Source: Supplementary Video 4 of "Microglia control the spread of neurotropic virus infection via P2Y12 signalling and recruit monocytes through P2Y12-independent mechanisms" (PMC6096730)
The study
The authors use a pseudorabies virus that spreads between connected neurons to study how microglia, the brain's resident immune cells, respond to infected cells, and what the purinergic receptor P2Y12 does in this. They work in mice, in primary mouse cultures and on human brain tissue.

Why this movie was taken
It is one of the uninfected control recordings for the culture experiments; no virus was added. Primary mouse cortical neurons (prepared from day-15 embryos) are cultured with microglia from CX3CR1+/gfp mice, seeded on top of the neuronal culture. Grey is phase contrast and shows all cells; green is GFP and marks the microglia. Neurons carry no fluorescent label. Single panel. Phase-contrast and fluorescent images were recorded every 10 min for 7 h; a clock in hours is printed at lower right. Scale bar 50 µm.

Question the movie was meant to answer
How does a microglial cell move and change shape among uninfected neurons, and what, if anything, happens to the neuronal network around it?

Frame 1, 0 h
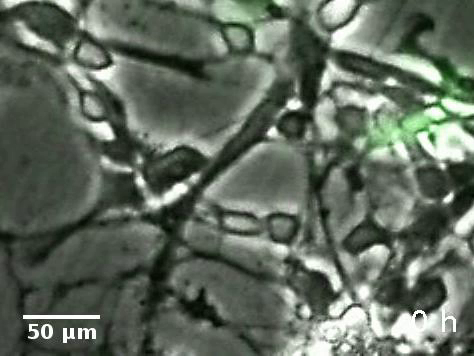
Cortical neurons have organised themselves here into a two-dimensional network: their cell bodies gather in clumps, and their axons and dendrites run together as thick fascicles that branch across largely bare substrate. The thickest bundles look straight, continuous and probably under tension, with no widespread beading or fragmentation, so the network appears structurally intact, although phase contrast cannot tell us whether the neurons are firing. Granular, refractile material in the crowded lower corner is probably debris or dying cells, common in primary cultures.

CX3CR1-driven GFP identifies the microglia seeded onto this network. One or more lie in the dense cell cluster and along the neurite bundle beside it, with an elongated, branched outline; another sits at the upper edge. Signal is soft and the cells overlap, so I can't yet assign every process to one cell.

In brain tissue, microglia survey their surroundings by extending and retracting actin-driven processes, and P2Y12 lets them steer toward ATP and ADP released by damaged cells. Cultured microglia usually crawl more and ramify less. With no virus added, this recording sets the baseline: how much microglia move and reshape without infected neurons, and whether their contact disturbs the network. A single frame shows position and shape, not yet motility.

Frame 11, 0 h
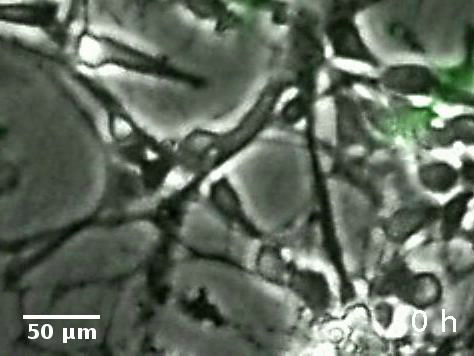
The network remodels mainly through cells moving along its cables. Several small, unlabelled cell bodies glide along neurite bundles: one on the left fascicle slides roughly 20 µm toward the central junction, and a neighbouring pair below the junction separates, one cell stretching into a teardrop with a long process. They are probably migrating neurons or glial progenitors pulling themselves along neurites, though phase contrast cannot identify them. The cable on the right straightens and thickens, probably as neurites zip together under tension, without obvious breakage.

The GFP-positive microglia stay near where they started but keep changing shape. The one in the dense cluster spreads faint, short-lived protrusions, then draws its elongated outline into a compact patch with a spiky border. That suggests actin-driven probing in place rather than directed travel, although overlapping cells and soft focus blur its edges. Since no virus is present, both the microglial probing and the movement of unlabelled cells belong to this culture's baseline.

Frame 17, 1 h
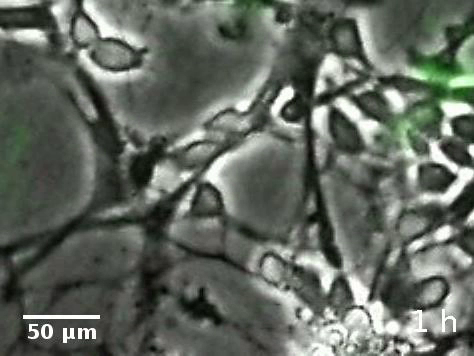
The microglia in the dense cluster keeps reshaping and starts to draw toward the edge. Its GFP resolves into an oval body with a short, forked extension reaching down between neighbouring cell bodies, while the part toward the edge pulls into a brighter, spiky, elongated shape. The signal runs between the two almost without a gap, so they may be one cell with two lobes rather than two neighbours, and the share of GFP lying inside the cluster falls by about half by the end. This fits actin-driven probing against adjacent cells followed by retraction of the inner lobe. Faint GFP also appears over the open area on the left, perhaps a thin or out-of-focus microglial cell; I can't yet call it an arrival.

Unlabelled cells move more. The upper-left cell withdraws its long taper by about 40 µm and becomes a plump oval joined to another cell body, while the teardrop below the junction shortens and shifts toward the cable. Loss of adhesion plus actomyosin contraction could explain both, as in migrating cells between strides. The main fascicles persist, so neither cell movement nor microglial contact visibly breaks the network.

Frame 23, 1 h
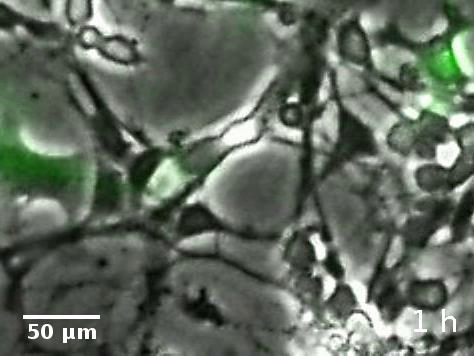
A microglial cell enters the open area on the left and at once sends out a long, flat process. Its GFP first appears at the edge of view, spreads into a broad patch with a sharp, curved margin, then extends in a single 10-min step as one unbroken tapering band past the left fascicle to the central junction, reaching roughly 70 µm farther. The fascicle's strands stay distinct where the band meets them, so the process probably slides under them along the substrate. At the same time the microglia in the dense cluster pulls its inner lobe out altogether and gathers at the edge as a compact, bright cell, consistent with retraction.

One small, unlabelled cell probably divides on the upper-left fascicle: it rounds into a phase-bright sphere, then gives two smaller round bodies that stand apart for one step and pair up again, the larger one elongating. I earlier read its withdrawn taper as a pause in migration, but it now looks more like preparation for mitosis. Neurons are postmitotic, so this would be a glial or neural progenitor; blebbing by a dying cell remains possible.

Near the cluster, an unlabelled cell spreads from oval to triangular and a cross-bundle thins to a fine strand, perhaps by neurites unzipping. The main cables hold.

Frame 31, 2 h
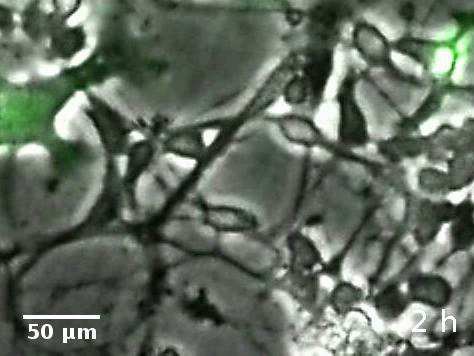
The left-hand microglia now travels: it swaps one protrusion for another, the mark of a crawling amoeboid cell. It pulls its process back from the central junction within one step, holds a broad lobe against the left fascicle, withdraws that too, then shifts upward and pushes a thin GFP-positive process past the fascicle, which widens into a lamella over the open area beyond. Actin polymerisation probably drives each advance and actomyosin the retraction. The edge microglia keeps changing shape and draws farther out of view.

Where the crawling cell crosses, the fascicle's upper end is no longer traceable and a clump of rounded cells enters from the corner. Contact may have pulled the neurites aside, but detachment under tension or simple covering by the clump would look similar. The linked pair is lost here after looking like one elongated body, weakening my division reading; that body keeps a sharp outline while GFP spreads past it, so the microglial process probably runs beneath it.

Elsewhere, spindle-shaped unlabelled cells keep gliding, the diagonal cable thickens, probably by zippering, and the vertical one thins.

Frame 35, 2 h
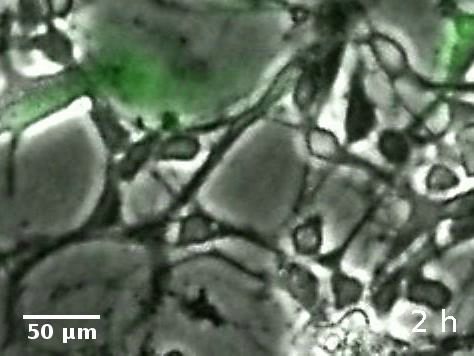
The crawling microglia moves its body past the left fascicle, turning last interval's probing lamella into real displacement: its GFP mass shifts about 70 µm in 20 min. Its lower lobe retracts first, GFP then draws out into a band across the crossing point, and the main mass ends up in the open area beyond, with a weaker GFP-positive tail behind. That order suggests actin-driven spreading at the front and actomyosin contraction at the rear. Because it stays flat on the substrate while the neurites form raised cables, it probably passes beneath them rather than over. Its front now reaches dark granules beside the junction, perhaps sampling debris; engulfment isn't shown.

The other microglia loses its compact, bright body and becomes an elongated band nearer the edge, so it too may now be moving rather than only reshaping in place.

Unlabelled cells also reorganise: the dense cluster loosens, one spindle-shaped cell rounds up and slides along its neurite, and another shortens and shifts about 20 µm toward the junction. The lower left fascicle and diagonal cable persist despite the crossing, arguing against widespread damage, although the fascicle's hidden upper end remains uncertain.

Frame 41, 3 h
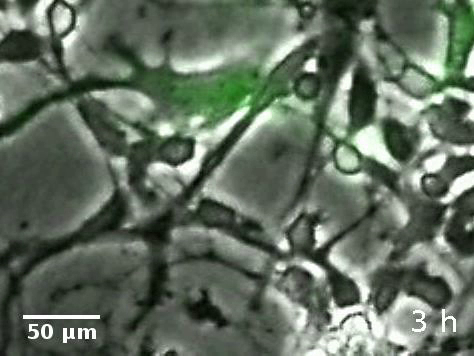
The crawling microglia completes its crossing and travels on, its GFP mass shifting about 65 µm in 30 min over the open area until its brightest part presses against the diagonal cable. Its front advances first, then slows at the cable. Behind it, the GFP-positive tail narrows step by step into a taut, phase-dark strand that still runs into the cell and still carries weak GFP, so the strand is the cell's own trailing process stretched between its rear adhesions and its advancing body. Cultured microglia are known to crawl this way, with a broad lamella in front and a uropod behind [PMC3423073]. Its far margin draws into concave arcs between thin spikes, as expected when a contracting edge stays anchored at adhesions. Faint GFP beyond the cable, reaching a rounded unlabelled cell, may be a thin exploratory process or out-of-focus signal.

The other microglia elongates and plants a forked end on neurites and a neighbouring cell.

The left fascicle's upper end is traceable again, so my earlier uncertainty now favours temporary covering or displacement over severing. Unlabelled cells slide roughly 20 µm along neurites, one becoming a spindle before rounding. The vertical strand re-thickens, probably by zippering; the diagonal cable holds under contact.

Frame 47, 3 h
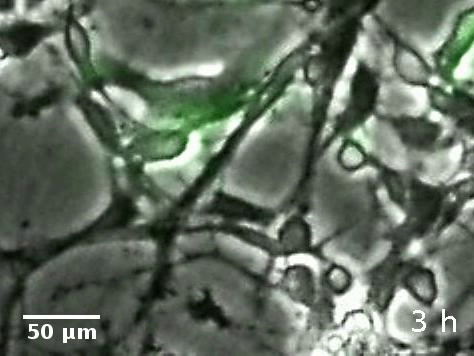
The crawling microglia lets go at the rear. Its tail stays taut at first, then parts near the left fascicle: the outer length recoils into a dark clump on bare substrate, while the inner end springs back as a broad GFP-positive lobe that stays anchored on the fascicle for a while. The outer length carried weak GFP until it parted, so this is most likely a trailing process torn from its last adhesion, leaving fragments behind as migrating cells often do, and not a neurite breaking. The fascicle it was stretched across stays continuous.

The microglia's advance also stalls at the diagonal cable. It spreads a GFP lamella just beyond, largely withdraws it, then extends back and downward to an unlabelled oval cell body, whose outline stays sharp as GFP reaches it, suggesting the process slides beneath. That resembles actin-driven probing that changes direction on contact; engulfment isn't shown.

The other microglia pulls its forked foot off the neurites and contracts toward the edge. Unlabelled cells elongate or round up, and a fine cross-strand fades, but the major cables remain intact.

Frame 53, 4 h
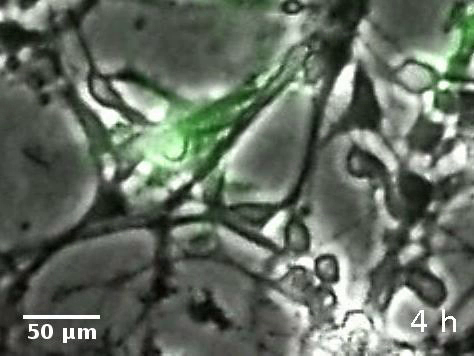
The crawling microglia now contracts and redirects itself. It first narrows its broad GFP sheet, giving up much of the open area above, then gathers into taut, GFP-positive cords along the diagonal cable, probably as actomyosin tension draws the sheet toward its anchor points. The unlabelled oval cell becomes rounder and ends up within the strongest GFP, but its dark outline stays visible, so the microglia has probably spread beneath or around it without taking it in.

Late in the interval, GFP appears across the cable and then around an oval body below the horizontal bundle. The microglia has probably pushed processes under the network, unless a second GFP-positive cell has entered. The other microglia reshapes into branched protrusions over its neighbours.

An unlabelled cell glides about 35 µm down the left strand toward the crawling microglia, while another changes from round to bent and elongated. The main cables remain continuous under the pulling, so this contact causes no visible wider damage.

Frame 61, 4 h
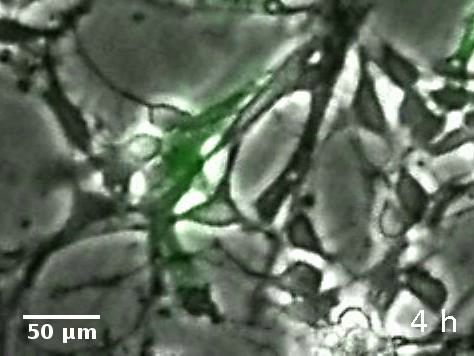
The crawling microglia reaches a lump of debris with a long process while its body barely moves. It first spreads GFP at the rounded cell and a neighbouring triangular one, then withdraws from the latter; a thin process past the left fascicle is just as brief. Another process then runs down beside the vertical strand for about 100 µm, and its GFP-positive tip lands on a dark clump about 20 µm across that had lain there unchanged since the start. Within 10 min a continuous GFP column fills in behind the tip, and part of the clump is drawn toward it. The main mass meanwhile shifts only about 15 µm. The process is probably actin-driven; whether the debris attracted it, for example by leaking nucleotides, or was met by chance can't be told. This is contact and the beginning of capture; uptake isn't shown.

The oval cell that had lain in the strongest GFP emerges as a phase-bright body without strong signal beside the microglia, so it was released rather than engulfed.

An unlabelled spindle cell slides about 45 µm down its strand, then stops beside the microglia. The diagonal cable still holds, though the horizontal bundle is harder to trace near the junction.

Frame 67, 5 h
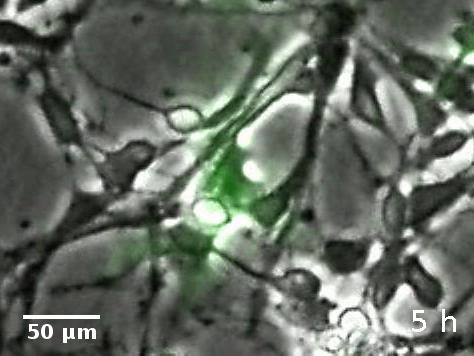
The crawling microglia carries off the debris clump, then turns away. Within 10 min of the process closing on it, nearly the whole dark mass leaves its site and travels about 35 µm up the shortening, GFP-positive foot. Ten minutes later it is broken into granules lying within the GFP near the junction, and after that little of it can be seen; only small specks remain where it had rested. This most likely shows the microglia clearing debris. In zebrafish, microglia form phagosomes at the tips of long extensions and transport them to the cell body [PMC9674339], which fits this sequence. Widefield images can't prove the granules are inside the cell rather than dragged on its surface. A fine arched neurite over the site loses its middle stretch from view as the foot withdraws, so it may have been pulled aside.

The cell then re-spreads as a GFP sheet beside the diagonal cable. A small lobe emerges in the open window beyond, and the brightest mass follows about 30 µm, abutting a triangular unlabelled cell: lobe first, body second, as when actin protrusion finds a gap before actomyosin pulls the bulk through. The GFP below the junction stays joined to this mass, so it is the same cell's foot.

The small unlabelled cell at the junction rounds into a phase-bright oval, suggesting lost adhesion, although microglial contact need not be the cause. Another rounds up on the thin upper strand, away from the main GFP mass. The diagonal cable stays continuous, and the horizontal bundle is traceable again on the left, so I no longer suspect a break there.

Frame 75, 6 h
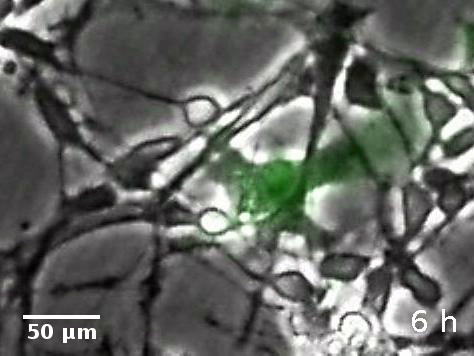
The crawling microglia makes its longest reach so far, passing the steep bundle on the far side of its window. It first spreads a very thin GFP sheet through the adjoining gaps between neurites, with an upper lobe and a lower foot. The upper lobe then strengthens into a broad band extending about 80 µm beyond the bundle, while the foot withdraws, leaving a concave margin. Thin neurites cross the band as sharp, unbroken lines over a blurred GFP edge, which suggests that the cell lies beneath them. The brightest mass follows by roughly 35 µm, consistent with actin-driven spreading, then actomyosin contraction. GFP below the junction and along the diagonal cable fades meanwhile, as the rear is drawn in. Dark round bodies beyond the bundle, present before GFP reached them, are covered by the foot and gone after it retracts, so the cell may have picked them up or displaced them.

The fine arched neurite below the junction is traceable along its former course again, so it was probably displaced rather than severed.

An unlabelled cell near the dense cluster rounds into a phase-bright sphere, then two dark bodies occupy its place, probably a dividing progenitor, though a neighbour moving in is possible. The edge microglia largely leaves view. The main cables persist, with the steep bundle's lower end partly covered.

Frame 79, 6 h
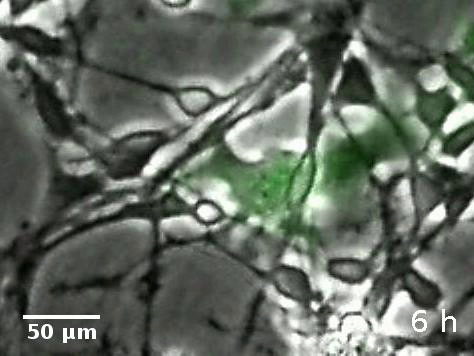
The crawling microglia stops advancing and flattens, straddling the steep bundle. Its rounded, bright GFP mass thins within one step into a granular sheet, then a tapered process reaches back to the diagonal cable. Beyond the bundle, its band condenses nearer the bundle while its far upper part fades. Spreading on one side and partial retraction on the other suggest competing actin protrusions with no dominant front. The drop in brightness probably reflects a thinner cell, not less CX3CR1-driven expression. Dark specks in the sheet could be vesicles, including debris taken up earlier.

At the steep bundle's lower end, a slim outline appears between two dark edges, in the same place as the triangular unlabelled cell seen beside the microglia before. It is most likely that cell, narrowed as the microglia spreads, with its edges sharp against the GFP; this again fits a microglia sliding underneath and leaves no reason to think the bundle was cut.

The rounded cell on the upper strand flattens back toward a spindle, so its rounding was reversible. The horizontal bundle splays into finer strands on the left, but the main cables hold.

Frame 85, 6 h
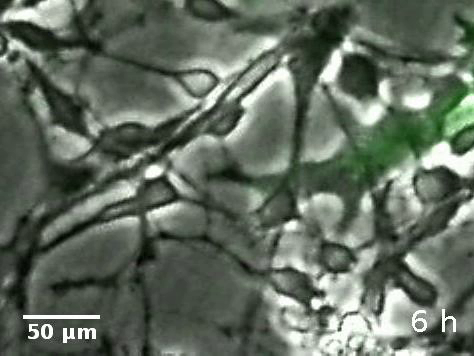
The crawling microglia ends its stalemate over the steep bundle and moves toward the dense cluster, its GFP mass shifting about 75 µm in 30 min. Its far band brightens first, then lengthens among the clustered cells as the granular sheet behind empties; only a weakly GFP-positive, phase-dark strand still trails back toward the diagonal cable, a tail like the one it drew out after its first crossing. Probably one front won adhesion and actomyosin pulled the rear across. GFP now runs up to that of the edge microglia, so the two may be touching, or the edge cell may be contributing signal.

As the microglia withdraws, the slim unlabelled cell at the base of the steep bundle widens back into a triangular body, attached and apparently unharmed after being surrounded by GFP for about an hour.

The phase-bright oval at the junction flattens, rounds, then flattens again about 35 µm along the horizontal bundle, showing that its adhesion recovers. Another unlabelled body apparently slides roughly 50 µm down the diagonal cable and slows. The steep bundle and diagonal cable remain continuous after the microglia leaves, so its passage causes no visible lasting damage.

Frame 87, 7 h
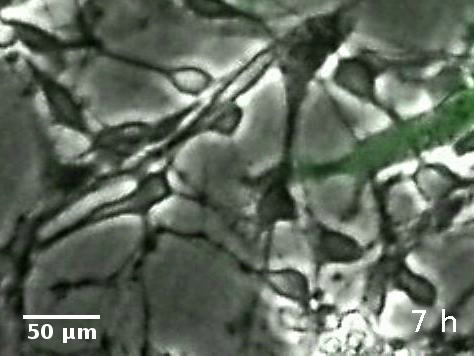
The crawling microglia polarises into a smooth, tapered band, drawing its rear in while staying attached at the steep bundle. The diffuse GFP sheet narrows to straight margins, its tail ends at the bundle, and GFP fills more of the gap at the edge of view. The strand trailing toward the diagonal cable is lost, apart from a short dark stub that now seems to belong to the triangular cell. Actomyosin tension along the cell's axis probably straightens it, though the edge microglia may still contribute signal.

A rounded unlabelled cell nearby becomes a teardrop, with a process reaching the microglia; another flattens from round to spindle. Both remain adherent beside it. An oblique process in the dense cluster shortens into a clump, cause unclear.

The main cables end the recording continuous. Without virus, this microglia roamed, probed and reversed repeatedly, probably passing beneath neurites and cell bodies that kept their form afterwards. The one taut strand that parted was most likely its own tail. It released the cells it had covered and most likely cleared a lump of debris, though uptake was not proven.

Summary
Neurites form cables under probable tension, unlabelled cells slide along them, and GFP-positive microglia crawl among them. The cables keep remodelling on their own: strands thicken, thin or split, probably by zippering and unzipping. During the first hour, the microglia in the dense cluster mostly changed shape; at about 1.5 h it pulled out to the edge of view. A second microglia entered on the left by about 1–2 h and crossed the whole field. Its pace was uneven. It passed the left fascicle and reached the diagonal cable in roughly 40 min, stayed around that cable and the junction from about 3 to 5.5 h while sending out processes in several directions, then moved past the steep bundle into the dense cluster by 7 h. If this is one cell throughout, as the unbroken GFP suggests, it covered about 260 µm net in 5 h, or about 50 µm per hour. Thin lobes usually led and the body followed, with a tail drawn out behind, consistent with actin-driven protrusion and actomyosin contraction, though neither was labelled.

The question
The movie answers this for one cell. The microglia alternated broad sheets, long thin processes and compact forms, and reversed after contacts. It probably travelled beneath the network: neurites and unlabelled cell bodies kept sharp, continuous outlines where the blurred GFP sheet met them. Phase contrast gives no direct depth, so this is inferred. The neurons' network was rearranged but not visibly harmed. The left fascicle, diagonal cable and steep bundle were continuous after the cell had passed, a fine arched neurite that was lost from view at about 5 h was back on its course by about 6 h, and an oval and a triangular cell that had lain within the GFP were both released. The taut strand that parted at about 3.5 h carried weak GFP and was most likely the microglia's own tail. Neuronal activity was not measured, merging GFP at 7 h leaves the two microglia hard to separate, and one field cannot establish typical behaviour.

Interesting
First, the microglia most likely cleared debris without any virus present. A dark clump lay unchanged for almost 5 h. A GFP-positive process about 100 µm long touched it, and within 20 min the mass had left its site and moved about 35 µm up the retracting process; 10 min later it was granules within the GFP. I am confident of the removal, less so of ingestion, because dragging on the surface could look the same. A pH-sensitive debris dye with a lysosomal marker would test uptake. The same cell covered living neighbours and let them go, so it may tell debris from healthy cells.

Second, unlabelled cells round up and re-flatten, including one on the upper strand away from the main GFP mass. This suggests reversible adhesion during migration rather than death; two others rounded and were followed by paired bodies, as in division. I am fairly confident of the reversal, less of the cause. Neuronal and progenitor markers with a death dye, in cultures with and without microglia, would separate these.

Third, if the microglia slides under the cables, the network may tolerate it because it adheres to the substrate and does not pull on neurites. Confidence is low; confocal sections with labelled neurites and traction-force imaging would test this.

